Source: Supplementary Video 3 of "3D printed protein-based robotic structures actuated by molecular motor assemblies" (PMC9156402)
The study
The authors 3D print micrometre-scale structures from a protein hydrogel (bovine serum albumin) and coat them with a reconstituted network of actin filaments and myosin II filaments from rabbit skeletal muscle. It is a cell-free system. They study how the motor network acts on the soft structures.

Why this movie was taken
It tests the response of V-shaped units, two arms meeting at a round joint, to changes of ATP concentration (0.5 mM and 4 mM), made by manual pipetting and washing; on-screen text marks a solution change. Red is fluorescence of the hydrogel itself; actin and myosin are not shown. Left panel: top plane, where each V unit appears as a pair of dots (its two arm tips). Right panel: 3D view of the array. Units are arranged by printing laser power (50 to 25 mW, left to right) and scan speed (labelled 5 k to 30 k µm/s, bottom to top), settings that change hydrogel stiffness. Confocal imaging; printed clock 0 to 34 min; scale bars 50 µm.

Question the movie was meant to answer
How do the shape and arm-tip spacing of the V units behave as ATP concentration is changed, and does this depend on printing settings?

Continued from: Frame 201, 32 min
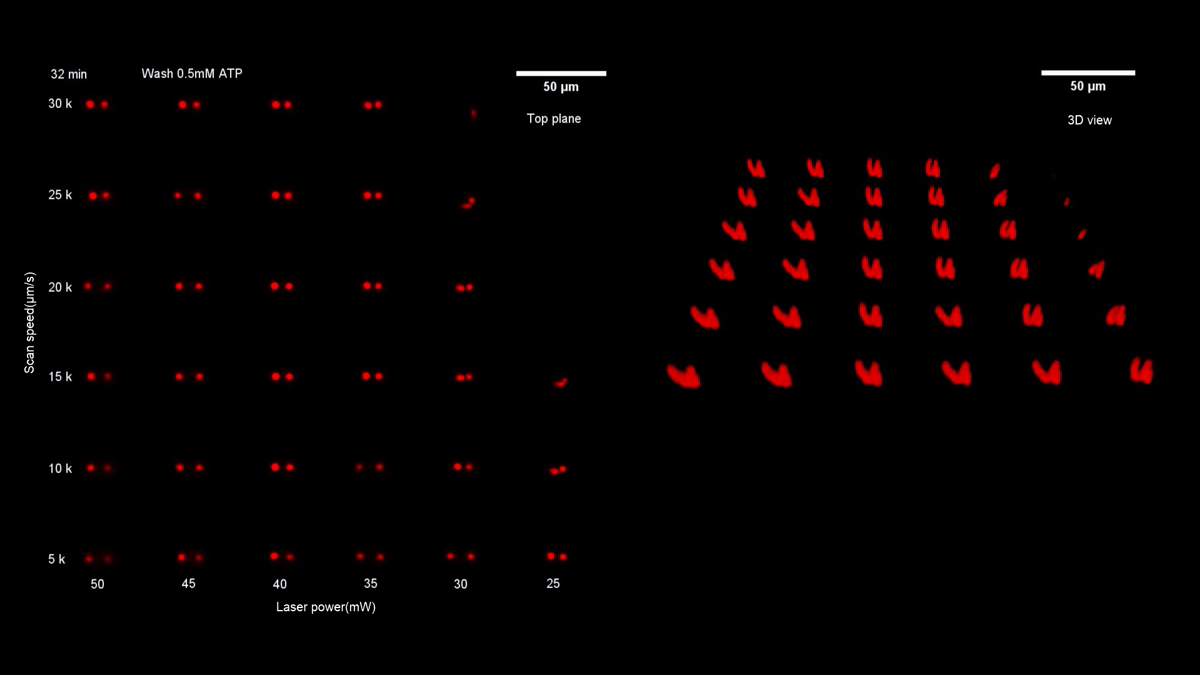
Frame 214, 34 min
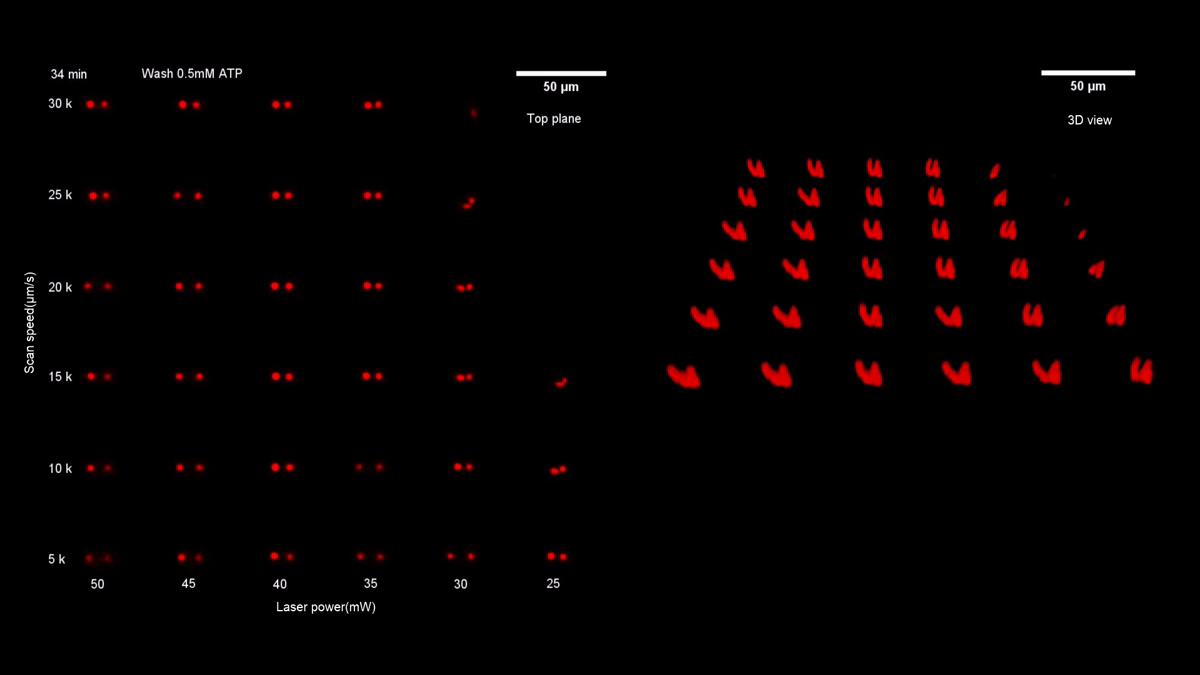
The V units reach a second, weaker closed state, with no arm moving clearly over the last two minutes, about fourteen minutes into the second 0.5 mM ATP step. Tip gaps rest near 6.2 µm at 35 mW and 20 k, 7 µm at 50 mW and 25 k, and 8 µm at 40 mW and 20 k. The 30 mW, 20 k tips are about 5 µm apart, those at 25 mW and 15 k still touch, and the 35 mW, 10 k unit stays open near 11 µm.

The system therefore behaves like a reversible but imperfect actuator: many arms close in 0.5 mM ATP, partly reopen in 4 mM, and close again after the wash. Recovery differs between units. The 50 mW, 25–30 k tips return almost to their 6 min spacing, whereas the 40 mW, 20 k tips remain about 1.7 µm wider. This fits a steady balance between motor tension that falls at high ATP and gel elasticity, with part of the network probably lost or rearranged in the first cycle. Cutting the coat now would test the balance: recoil would reveal stored elastic stress, while no recoil would suggest a deformed gel.

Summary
Albumin gel V units carry an actin–myosin II coat. Coat tension pulls the arms together while gel elasticity pushes them apart. At 0 min, intact units stand open at about 10.5 µm; under-cross-linked 25 mW units at 20 k and above are remnants. In 0.5 mM ATP, soft arms bend by 2 min, and by 4 min 35–40 mW units at 15–30 k have narrowed to roughly 6–8 µm, tightening further to 6 min. Most closed units partly reopen by 8 min in 4 mM ATP, then hold to 18 min, probably because faster myosin detachment lowers tension.

After the wash to 0.5 mM ATP most of these units close again, slowly and less strongly. From 18 to 34 min, 50 mW, 25 k goes from about 9 to 7 µm and 35 mW, 20 k from about 8.4 to 6.2 µm. The coat can therefore still tighten after one cycle.

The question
The movie largely answers it. In most responding units, arm-tip spacing follows ATP: narrower in 0.5 mM, wider in 4 mM, narrower again after the wash. Of 25 measurable units that closed at first, 21 re-closed by more than 0.3 µm; six that never closed clearly did not narrow then either, which argues against focus drift or uniform shrinkage. Printing settings matter. Lower laser power generally gives more closure (about 20% at 50 mW and over 50% at 25–30 mW by 6 min), and faster scanning tends to as well. Reversal is clearest at 35–40 mW and in fast-scanned 50 mW units; the 50 mW, 5 k unit barely moves. Exceptions, only one full ATP cycle, and no washing or myosin-free control limit the conclusion, and motor activity is inferred.

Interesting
1. The same-side arm does most of the bending, in closing, opening and re-closing, across the array: a median of nearly 4 µm against 0.5 µm for its partner by 6 min. Arm printing order could leave one arm softer, or the coat could be uneven. The asymmetry is clear; its cause is a guess. Reversing the printing order or rotating the design would test it.

2. Some units uncouple from ATP. The 45 mW, 15 k and 25 k units close by 4 min and spring open by 6 min, before 4 mM ATP is labelled; 45 mW, 20 k reopens at 8 min; none of the three re-closes, and 35 mW, 10 k stays open throughout. Local coat rupture or poor attachment is plausible, with moderate confidence, because neighbours still respond. Imaging labelled actin and myosin on the same units would test it.

3. The most tightly closed units largely hold their shape through 4 mM ATP: 30 mW, 15–20 k tips reopen by only about 1–1.5 µm, and the 25 mW, 15 k tips remain touching. Softness alone is not enough, since 30 mW, 10 k reopens from about 5 to 7.7 µm. Weak elastic recoil, tip adhesion or permanent gel deformation could each latch them. The hold is clear, the mechanism uncertain. Severing the coat, or dissolving its actin, would show whether the arms spring back.

